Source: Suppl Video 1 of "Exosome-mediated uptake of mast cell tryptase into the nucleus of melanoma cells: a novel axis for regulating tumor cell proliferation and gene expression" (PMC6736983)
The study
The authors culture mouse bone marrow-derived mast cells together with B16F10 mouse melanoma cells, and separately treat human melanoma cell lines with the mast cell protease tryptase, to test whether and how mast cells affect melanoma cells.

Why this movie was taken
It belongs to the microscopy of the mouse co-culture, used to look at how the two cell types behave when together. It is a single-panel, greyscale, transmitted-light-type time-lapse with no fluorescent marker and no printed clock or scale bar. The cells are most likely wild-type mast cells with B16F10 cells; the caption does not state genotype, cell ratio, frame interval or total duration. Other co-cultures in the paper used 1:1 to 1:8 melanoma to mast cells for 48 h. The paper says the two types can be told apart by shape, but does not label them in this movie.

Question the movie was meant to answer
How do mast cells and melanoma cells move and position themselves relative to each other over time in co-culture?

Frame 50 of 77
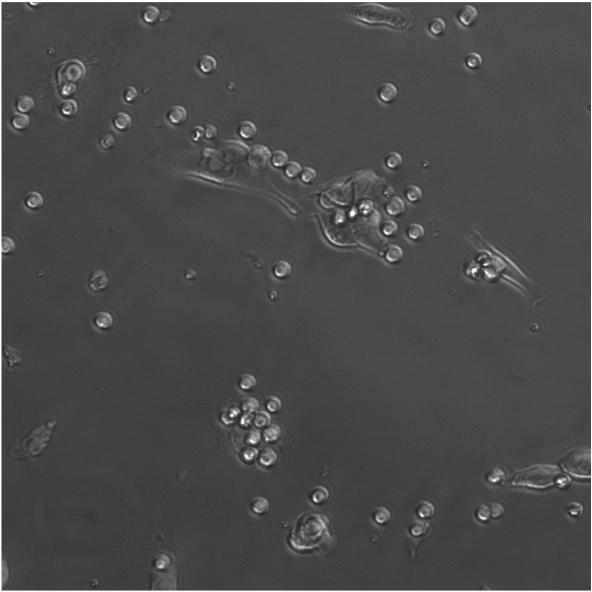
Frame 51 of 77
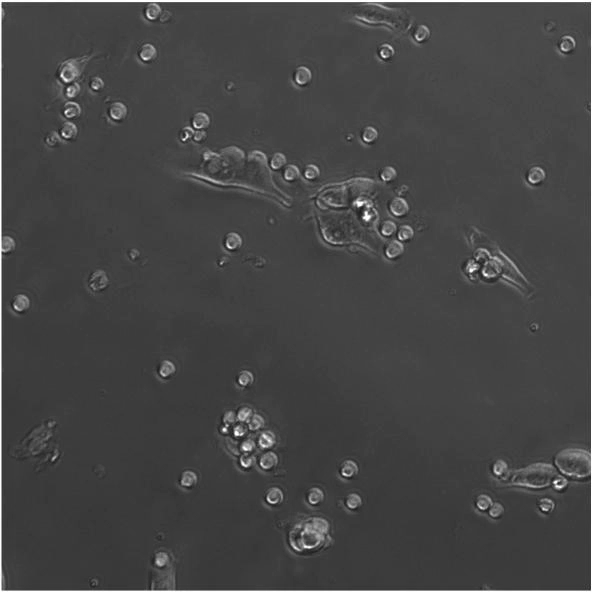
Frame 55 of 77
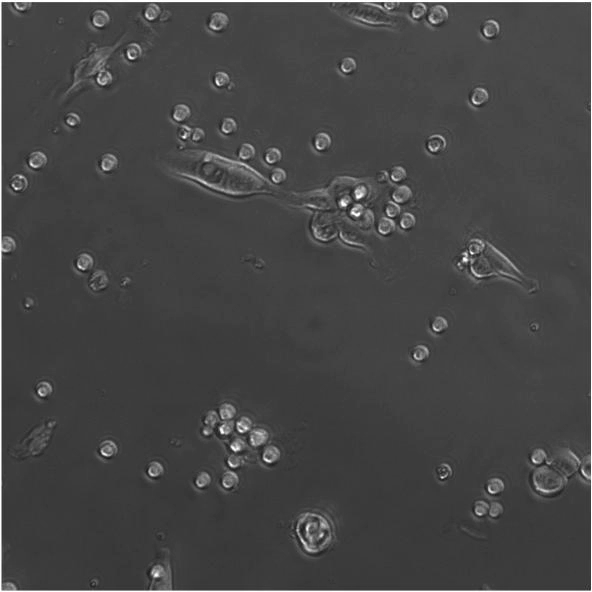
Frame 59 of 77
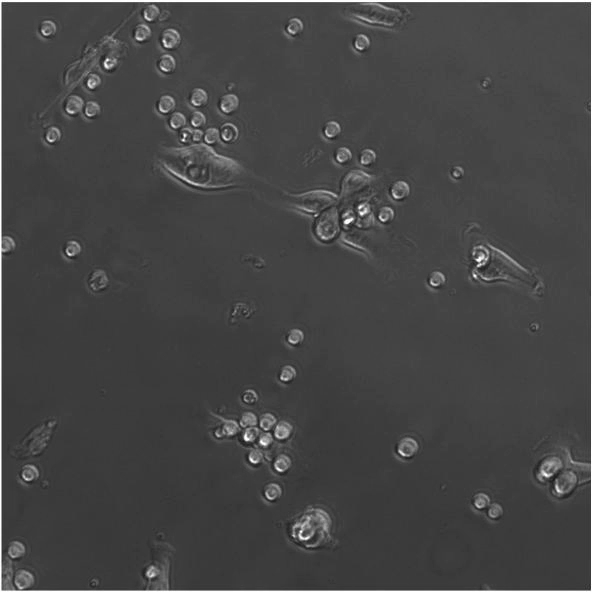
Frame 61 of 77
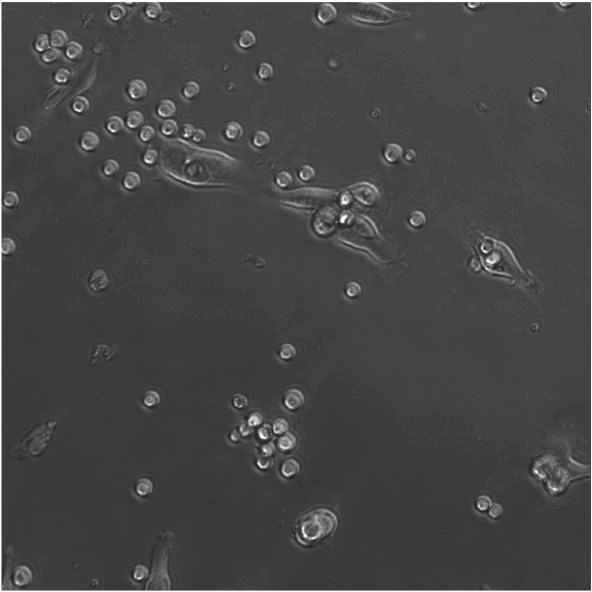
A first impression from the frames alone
Dividing melanoma cells repeatedly return to a single visible outline. Seen: the upper-left capsule pinches into two lobes (frame 46), then mostly reads as one fibrous spindle (frames 53-57). The left cell forms two domes (48-50), then one spindle (53-55), later a sheet with a round body in it (66-77). The lower-right cell becomes two bodies (59), one compact mass (62-69), then one broad tapered sheet (70-77). Across the field, about eight probable divisions bring no obvious matching rise in separate melanoma outlines. Known: a furrow can regress and leave a binucleate cell, and sister cells can also overlap or crawl out of view. Inference: some of these divisions may not finish, or sisters may re-merge or stack. The notes treat each case alone; the repetition is what deserves a second look.

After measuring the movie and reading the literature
Cells overlapping after division can look fused
In four melanoma cell divisions followed in one movie, none was shown to fail; at one site the apparent single cell already contained a second cell beforehand, and the other three could not be fully followed because cells overlap.

The tests this claim needs, nuclear and membrane labels, z-stacks and a melanoma-only time-lapse, do not exist for this movie. Of 4 divisions scored, 0 showed two nuclei in one membrane and 0 gave two nucleated daughters followed to the end. Failed division is therefore neither shown nor excluded. The 'single outline' appearance is better explained as cells overlapping in projection, with about 70% confidence.

At the upper left the cell furrows at 46 and has two lobes at 47. It reads as one spindle at 50-56. Two contours then appear, clearest at 61 as two side-by-side spindles, and at 64-69 there is a fan and a separate sheet under mast cells. This favours two cells. Against it, a strand links the two at 64-67 and they come together at 70-71, so one stretched cell remains possible.

At the left site the report conflates cells. Before division the outline already held a rounding mother and a flat neighbour with a round nucleus and bright dot. The mother divides at 48-49; the dotted neighbour persists and is the cell that rounds up at 65-69, with another flat nucleated cell to its left. One daughter is never resolved.

At the lower right two daughters of 9.5-11 px radius overlap at 61-62. The compact body afterwards has a radius of 10-11.9 px, against 13.8-14.2 px for the mother, while flat arms spread beneath it. That favours stacking. Areas at 64-67 are larger than either daughter, which counts against a clean answer, although the surrounding sheet inflates them. A discontinuity at 69-70 and the frame edge prevent closure.

The bottom division, not named by the first reader, stays a compact nested mass to the end. Its inner body matches a mast cell in size, and a mast cell touched the mother beforehand.

The nested look in 2 of 4 leaves a small chance of cell-in-cell formation around mitosis, known from epithelial and cancer lines (PMC5505699). One-plane transmitted light cannot separate enclosure from superposition. Any role of mast cells or tryptase is untested.

The source paper cites this movie only for mast-cell attraction. Fig 1, the co-culture figure, reports reduced B16F10 numbers and fixed contact images, not division outcome. The one other movie has no time axis, so repetition cannot be tested.

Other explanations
1. Furrow regression or sister re-fusion at one or more of the 4 sites, about 15%. For: single outlines after pinching; strand at upper left; area at lower right between one daughter and the pair. Against: 0 of 4 show two nuclei in one membrane; lower-right radius is below the mother's.
2. Cell-in-cell (a sister, or a mast cell, inside another cell) at lower right or bottom, about 10%. For: ring-within-crescent look in 2 of 4. Against: stacking looks the same; no membrane or z data; the bottom inner body is mast-cell sized.
3. Sampling gaps, focus or cropping alone, about 5%: discontinuities at 49-50 and 69-70 and the frame edge add confusion, but the upper-left pinch (46-48) and lower-right overlap (59-63) lie in stretches without a marked jump.
4. Sisters leaving the field: possible at the lower right and bottom edge, not seen at the other two.

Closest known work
Nearest opened: PMC5505699, mitosis-driven entosis in adherent epithelial and cancer cells, including one daughter invading the other, shown by time-lapse and 3D CLEM. Same: ring-within-cell look after division. Different: cell type, Cdc42 or Rap1 perturbation, and enclosure proven there but untested here. Left as new: nothing established; only an untested possibility in B16F10 with mast cells. PMC6736983 (source, opened): same co-culture, reduced numbers, division outcome not described in the passages read. PMC7317424 (opened): Mcpt6 and melanoma in mice; passages found say nothing on cytokinesis. Abstract only: PMC5702049, 70% of sisters stay neighbours in intestinal organoids; PMC5412395, cytokinesis failure and binucleate cells with v-Src.

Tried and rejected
Nuclear counts after each division: only partial, because mast cells and phase halos hide nuclei. Radius/area by ray edges: separates mothers from daughters (positive control), but not reliable where a sheet surrounds the body (64-67). Left-edge texture test for a cell entering at the upper left: invalid, because it picked up the bright image border; only the visual check remains. My first reading that the upper-left site refutes re-merging was weakened after seeing the connecting strand and the joining at 70-71. Early central cluster (4-35): several cells overlap throughout, no lineage assigned. Left-site event at 70 and bottom-edge cell at 62-77: not scorable.

